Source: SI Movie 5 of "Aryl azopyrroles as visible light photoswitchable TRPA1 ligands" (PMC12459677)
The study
The authors made aryl azopyrroles, small molecules that change shape under light, and test in living zebrafish larvae whether they allow optical control of the ion channel Trpa1b.

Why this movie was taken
It belongs to a heartbeat assay in 3 days post fertilization larvae of the line Tg(cmlc2:Trpa1b-2A-EGFP) in a trpa1b-/- background, so Trpa1b is present only in heart muscle cells. The heartbeat serves as the readout of channel state. Left panel: larva in DMSO (control). Right panel: larva in 20 µM TRPswitch-C. The images are greyscale; no EGFP colour is visible in the frames supplied. Violet and green squares below the scale bar mark when 390 nm and 555 nm light are on (10 s each in the assay); a red circle marks the illuminated area. The movie covers the first stimulation cycle, with time before and after it. The printed clock runs from 0 to 44.888 s, about 0.11 s per distinct frame. Scale bar 100 µm.

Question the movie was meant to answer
Does the heartbeat change with either colour of light, and does this differ between DMSO and TRPswitch-C?

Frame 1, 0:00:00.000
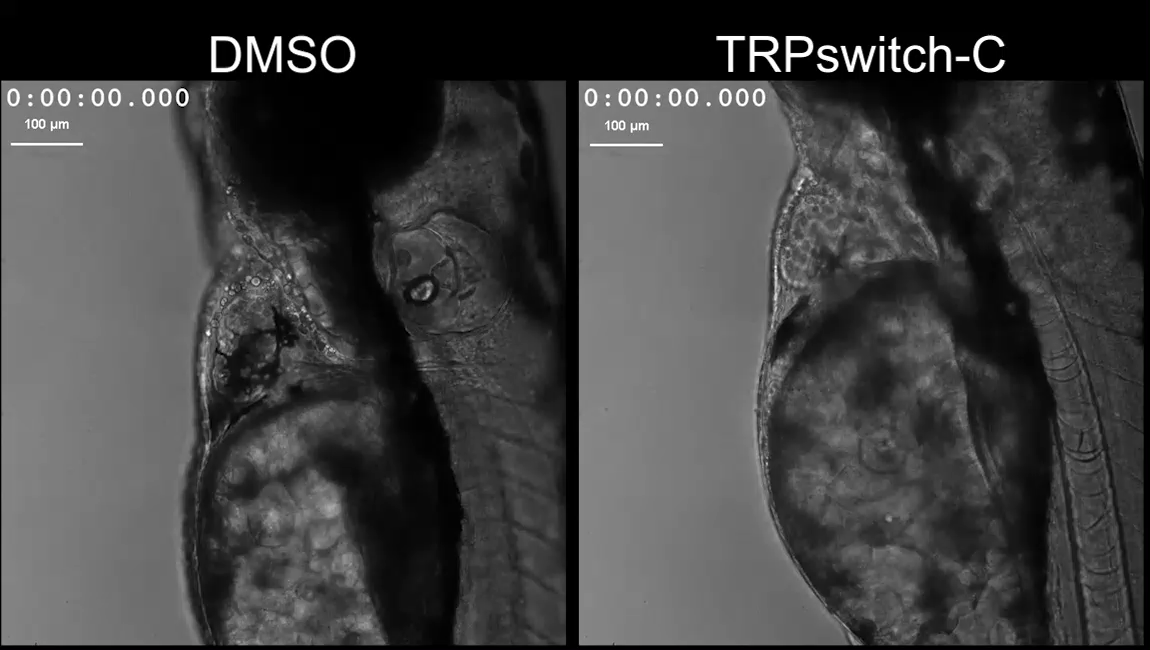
Each larva's two-chambered heart lies in the pericardial cavity, ventrally between the head and the large yolk. In the DMSO larva, dark branched pigment cells partly cover it. In the TRPswitch-C larva, cobbled, rounded outlines fill this region, probably blood cells within a chamber or cells of its wall.

At 3 days, pacemaker cells at the venous inflow normally start each beat. Depolarization spreads through the atrium, pauses at the atrioventricular canal, then enters the ventricle. Calcium entry triggers contraction, and each myocyte must repolarize and clear calcium before the next beat, usually two to three times per second.

These myocytes also carry Trpa1b, a nonselective, calcium-permeable cation channel that zebrafish hearts do not need for beating. If light turns TRPswitch-C into an agonist, inward current could hold the myocytes depolarized, inactivate their sodium and calcium channels and stop the rhythm. Switching the compound back should let the channels close and the membrane recover. Because larvae this small get enough oxygen by diffusion, they can survive a brief arrest. The DMSO larva tests whether light alone affects the heart.

Neither light marker is on, so this is the unstimulated state. A single frame cannot show beating or its phase; the coming frames must establish each larva's baseline rhythm.

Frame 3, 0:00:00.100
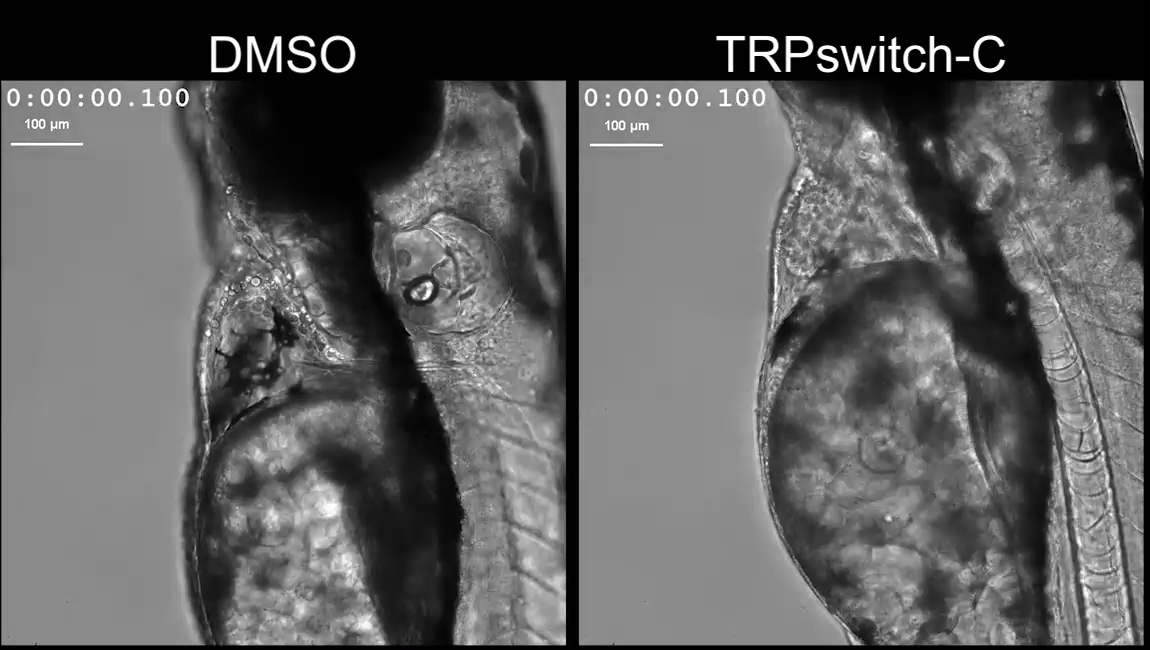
The TRPswitch-C heart is partway through a spontaneous beat: within 0.1 s the rounded chamber end next to the yolk draws back by about 15-20 µm and the cells behind it crowd together, while the yolk and notochord keep their positions. A retreat of the free end this fast is best explained by myocytes shortening and emptying the chamber, since 0.1 s is a fraction of one beat at the usual larval rate. The chamber lies at the ventral front of the heart, so it is probably the ventricle.

In the DMSO larva, the chamber outline beneath and around the pigment cells also changes, so its heart is probably in motion too, although pigment hides most of the wall. Both larvae brighten throughout, including yolk and trunk muscle, which is a change in image contrast and not a tissue response.

Neither light marker is on, so this motion belongs to the unstimulated baseline. It suggests that TRPswitch-C has not already arrested the heart, but a rhythm needs repeated cycles.

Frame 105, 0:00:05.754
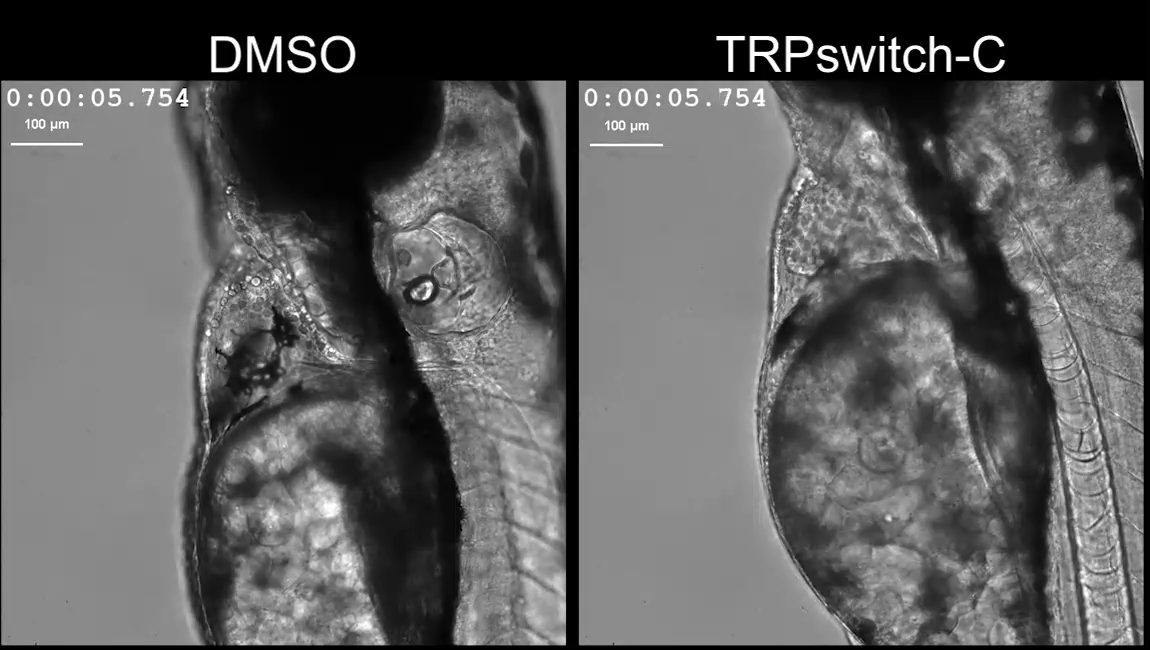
Both larvae are still in their unstimulated baseline, and the TRPswitch-C heart beats regularly at about 1.8 beats per second: the rounded chamber end advances to the yolk and draws back along the pericardial wall, while the yolk and notochord stay in place. Each cycle fits the chamber filling and then emptying as its myocytes relax and shorten. The cobbled cells return to the same arrangement at the same phase of every beat, which circulating blood would not do, so they are most likely cells of the heart wall, probably the myocytes.

The DMSO heart beats at about 2.0 beats per second, seen as the pigment and chamber outline shifting with each cycle.

No light marker is on, so 20 µM TRPswitch-C alone does not stop the heart. Probably the compound's dark-stable form opens too few Trpa1b channels to keep the myocytes from repolarizing. The slower rate in the treated larva could be ordinary variation between larvae or a mild effect of the compound, and one larva of each cannot tell.

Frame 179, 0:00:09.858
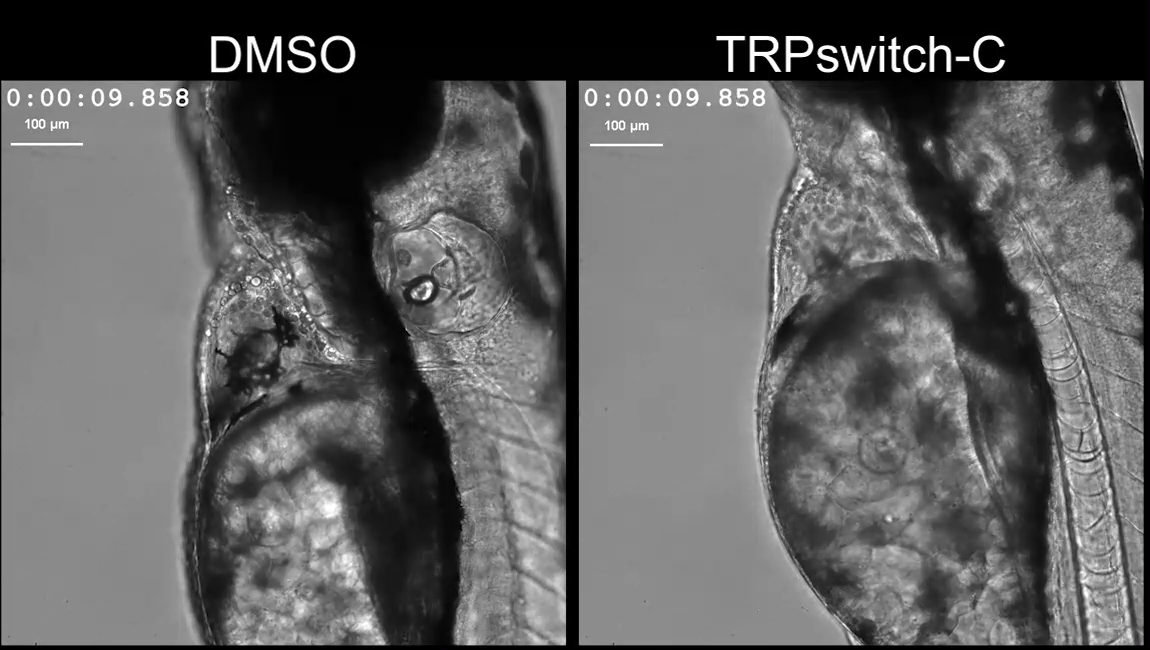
Both hearts are still in their unstimulated baseline, and the TRPswitch-C heart keeps a steady 1.8 beats per second with no sign of building toward arrest. Its chamber end extends toward the yolk and draws back every 0.55 s or so, without slowing or settling into a lasting contracted or dilated state. Its myocytes must therefore still be repolarizing and clearing calcium between beats. A slowly growing Trpa1b leak would probably load them with calcium and leave the chamber progressively less able to relax, which is not seen over these four seconds.

The heart is also driving the circulation: blood in the artery beneath the notochord moves too fast for single cells to be followed, and vessels in the head pulse.

The DMSO heart continues at about 2.0 beats per second beneath its pigment, while the ear stays put.

No light marker has appeared, so these nearly ten seconds serve as each larva's own reference. The rhythm is regular in both, and the treated heart is about 10% slower, a difference that predates the light.

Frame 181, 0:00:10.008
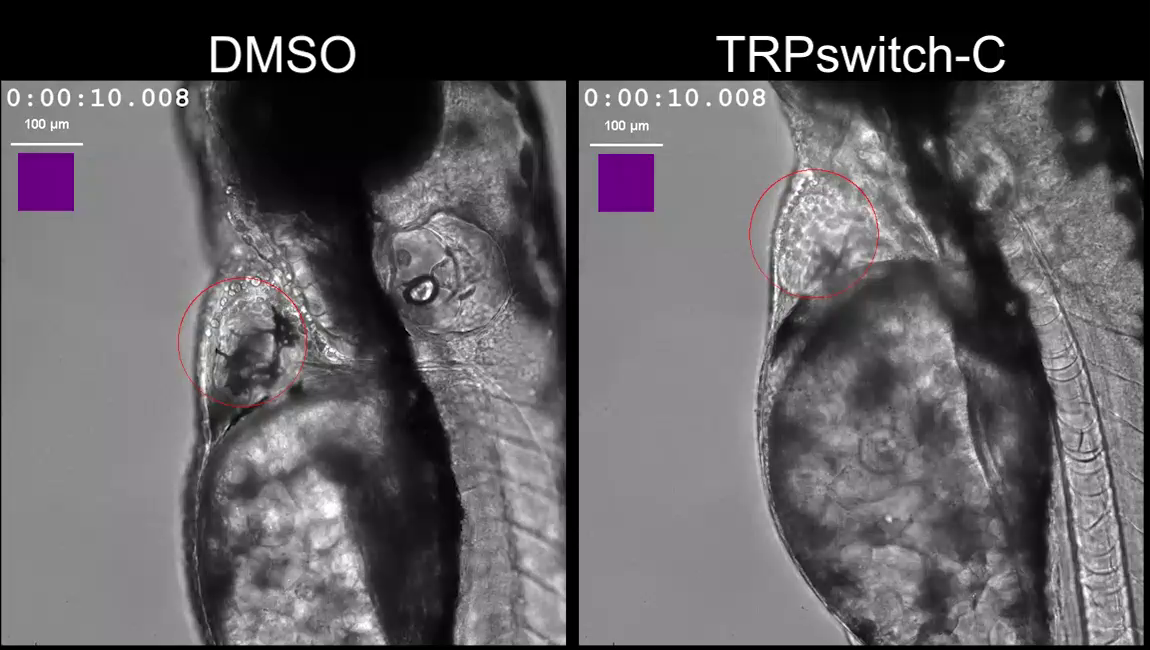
The 390 nm light has just come on over each heart, probably converting TRPswitch-C from its dark-stable trans form toward cis within the illuminated tissue. With earlier TRPswitch compounds, violet light opened Trpa1b and green light closed it. If this one works the same way, cations are now starting to enter the myocytes, but the frames show no current, and the response cannot yet be judged.

The TRPswitch-C heart changes phase across the interval: its chamber now shows a clear rounded end close to the yolk, probably fuller than 0.15 s earlier. Baseline beats produced similar shifts, so this need not be a light effect. Arrest would require the chamber to hold one shape longer than a normal beat.

In the DMSO larva, the pigment over the heart and the nearby chamber outline also shift, consistent with continued beating. The brightening inside both circles is added light, not a cardiac response.

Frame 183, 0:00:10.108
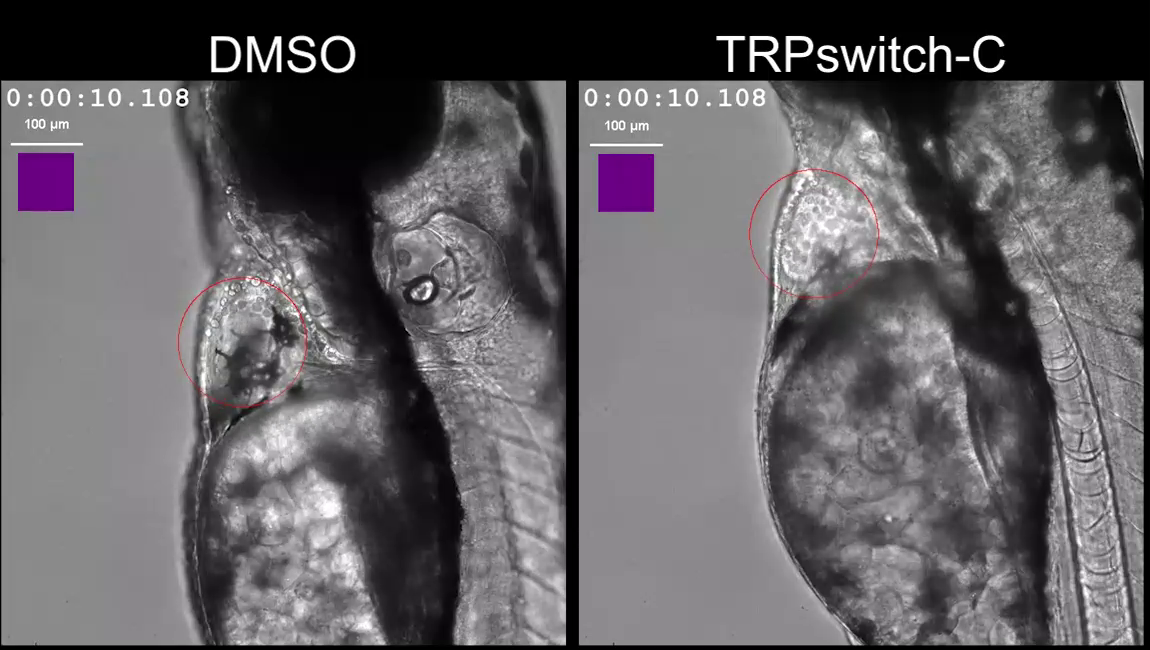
The TRPswitch-C chamber is contracting 0.1 s into the violet light: its rounded end, which reached the yolk when the light came on, has drawn back by roughly 20 µm with its outline still clear. This contraction falls about where the next beat was due in the baseline rhythm, so it is probably an ordinary, pacemaker-driven beat, though inward current through newly opened Trpa1b could have helped trigger it. In the DMSO larva, the heart also shifts beneath its pigment, so light alone has not stopped it at once.

This does not argue against Trpa1b opening. Azo compounds switch within picoseconds of absorbing a photon, but converting enough of them depends on light dose, and the inward current must then depolarize the myocytes. Depolarization during a contraction would not be visible until the muscle is due to relax. The test is whether this chamber refills, which at its own rhythm should happen within about half a second.

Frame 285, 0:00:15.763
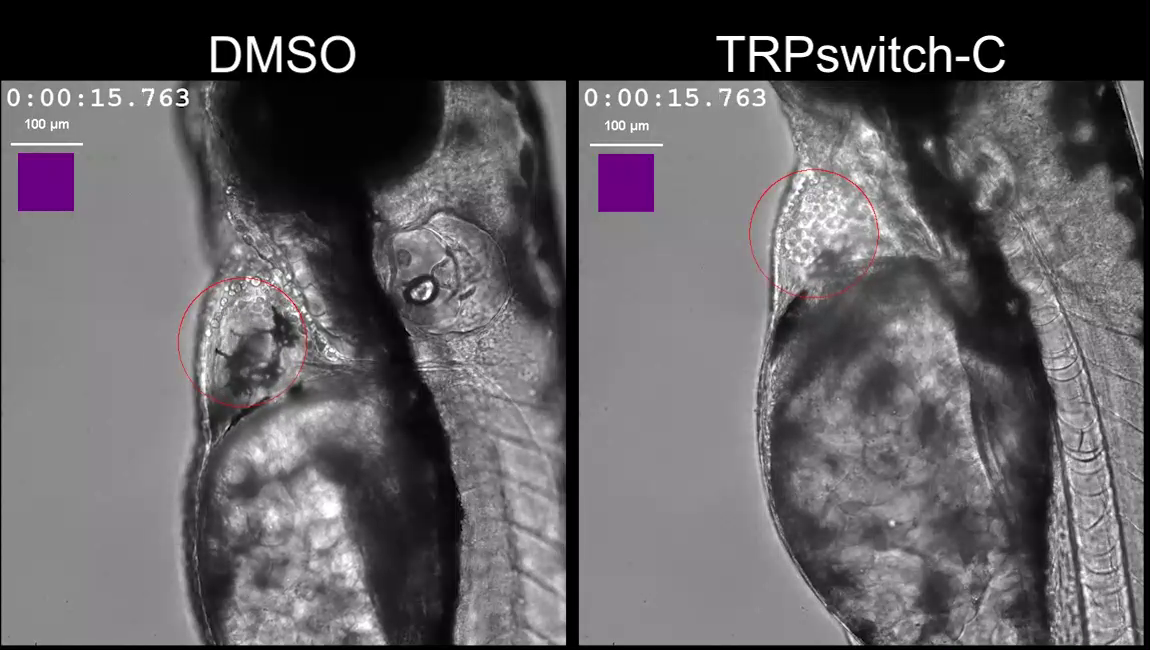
The TRPswitch-C chamber, probably the ventricle, stops beating almost at once under violet light: it completes the contraction under way at light onset, is drawn back by about 10.3 s, and never refills. Arrest therefore takes about 0.2-0.3 s, less than one beat. Over the next seconds the chamber end keeps retracting, by roughly another 10 µm, mostly in the first two, and its wall cells round up and crowd. A slow further shortening points to sustained contraction, probably calcium-driven, though a chamber that is not refilled could also shrink.

The whole heart is not silent. Tissue along the dorsal and yolk-side border of the stopped chamber keeps twitching at about 2.3 per second, faster than the 1.8 baseline, and is probably the atrium or inflow. In the artery beneath the notochord, blood slows until single cells can be followed at roughly 100 µm/s near 12 s and 60-70 µm/s by 15.8 s.

The DMSO heart keeps beating, at about 2.1 per second, so violet light alone does not explain the arrest. Probably violet-switched TRPswitch-C opens Trpa1b and cation entry holds the ventricular myocytes depolarized. In zebrafish larvae, channelrhodopsins in heart muscle arrest it with similar latencies of about 55-215 ms [PMC10435232].

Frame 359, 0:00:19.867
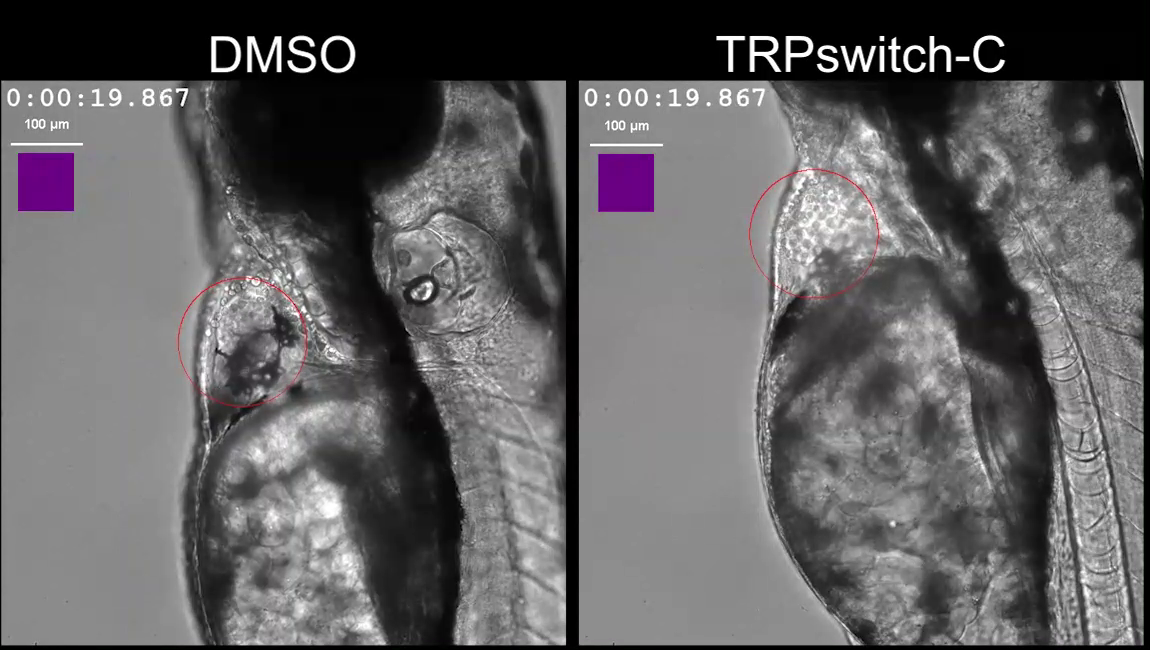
The TRPswitch-C chamber stays arrested to almost the end of the violet pulse, about 9.5 s after its last contraction. Its end creeps a few micrometres further from the yolk, and now lies roughly 10-15 µm beyond where it stopped in any baseline contraction. This fits a sustained contracture better than a relaxed, silent muscle, although poor refilling would add to it.

The border tissue, probably atrium or inflow, still twitches at about 2.2 per second, so the pacemaker region has probably not stopped. Either depolarization reaches this part less because the light circle covers it incompletely, or a smaller inward current there speeds its rhythm. The twitches do not drive effective output: cells in the artery beneath the notochord slow to about 50 µm/s, and vessel pulsation in the head fades.

The DMSO heart keeps beating at about 2.1 per second under the same light. TRPA1 channels often desensitize as calcium enters, yet the chamber does not recover here. Probably enough Trpa1b current persists to keep its myocytes depolarized, though lingering calcium overload could also hold them contracted. The comparison rules out light alone, but not a Trpa1b-independent effect of the switched compound, which would need larvae lacking the channel.

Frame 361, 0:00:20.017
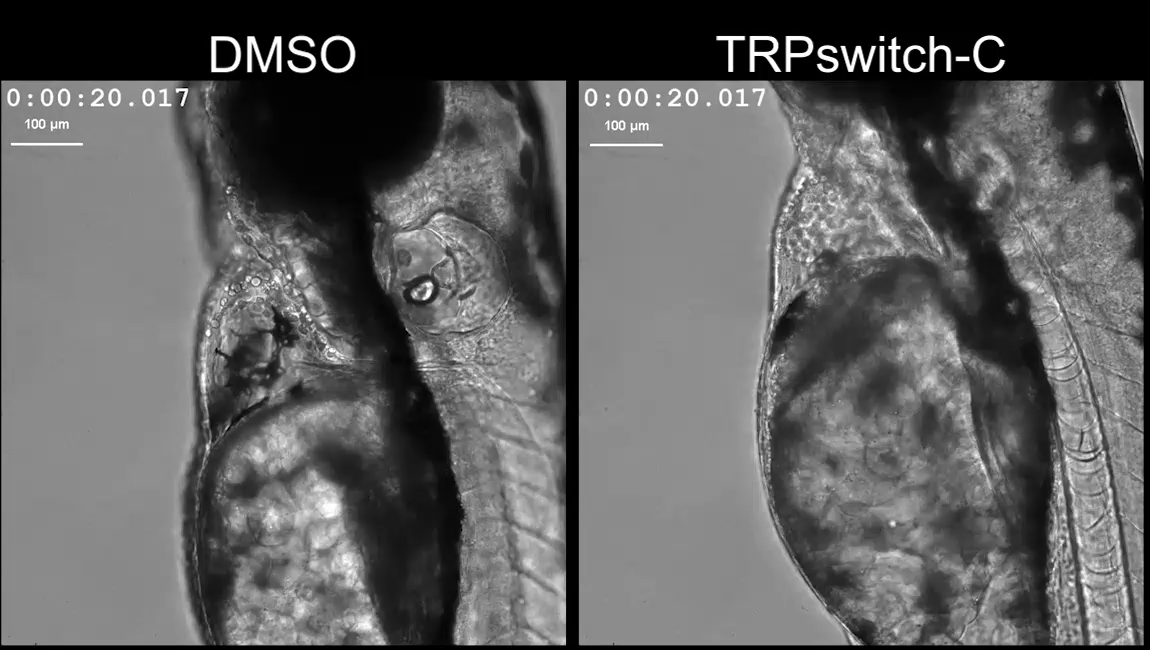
The TRPswitch-C heart stays arrested as the violet light goes off: the cobbled cells and the chamber edge near the yolk keep their places across 0.15 s. The cells look darker only because the added light is gone. In the same interval the DMSO heart moves through part of a beat, its pigment changing from a compact, rounded mass to a looser, more stretched shape while the ear stays put.

Violet illumination has ended and no green marker shows yet, so the arrest does not lift the instant the photons stop. That is expected if the violet-formed isomer, probably cis, stays at Trpa1b and keeps the channel conducting in the dark; azopyrroles often relax thermally far more slowly than this. But 0.15 s is less than one normal beat, and myocytes would need time to repolarize and clear calcium even if the channels had closed. Persistent channel opening and slow recovery therefore cannot yet be separated.

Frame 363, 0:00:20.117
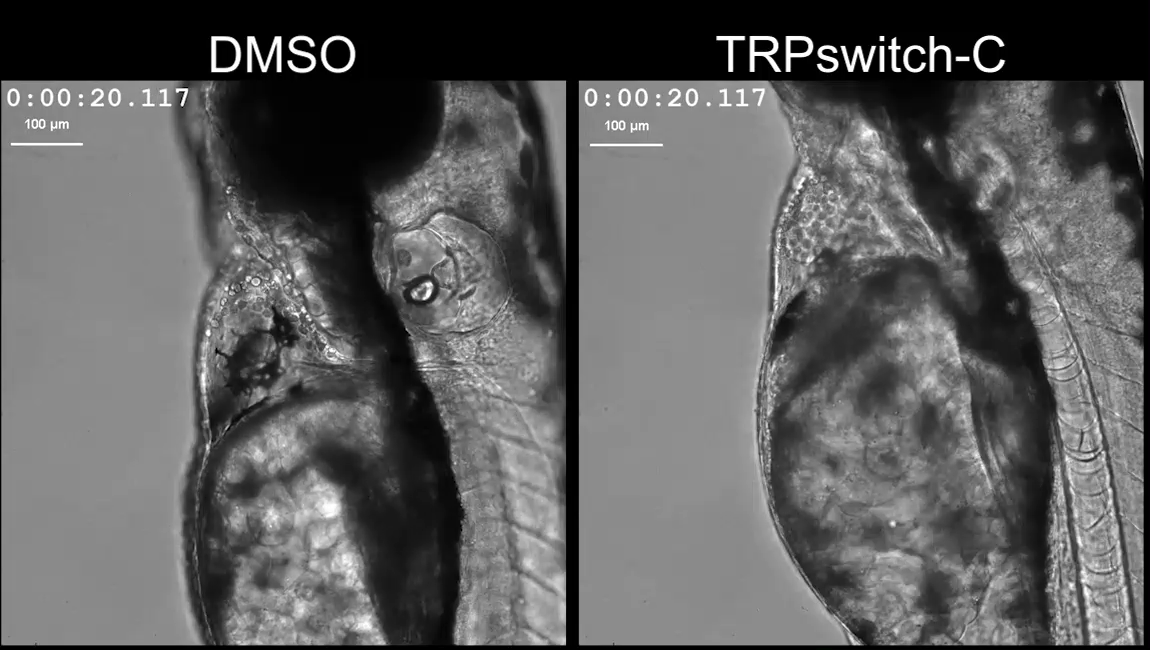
The TRPswitch-C chamber remains arrested in the dark after the violet pulse. Its cobbled wall cells keep the same neighbours and its end stays drawn back from the yolk; their outlines look crisper, but without displacement this is image sharpness, not contraction. The DMSO heart meanwhile moves through another part of its beat while the ear and yolk stay fixed.

The dark interval is still far too short, at a fraction of one beat, to show whether the arrest outlasts the light because Trpa1b stays open or because the myocytes recover slowly.

The cobbled cells also bear on how the chamber stopped. Before stimulation they returned to the same places in every beat, so they are most likely myocytes of the wall and not stalled blood. They are now rounded, closely packed and bulging at the chamber edge, which suggests that they are held shortened. A chamber stopped by loss of pacemaker drive alone would more likely rest relaxed and filled, so this posture favours depolarization with calcium retained in the myocytes.

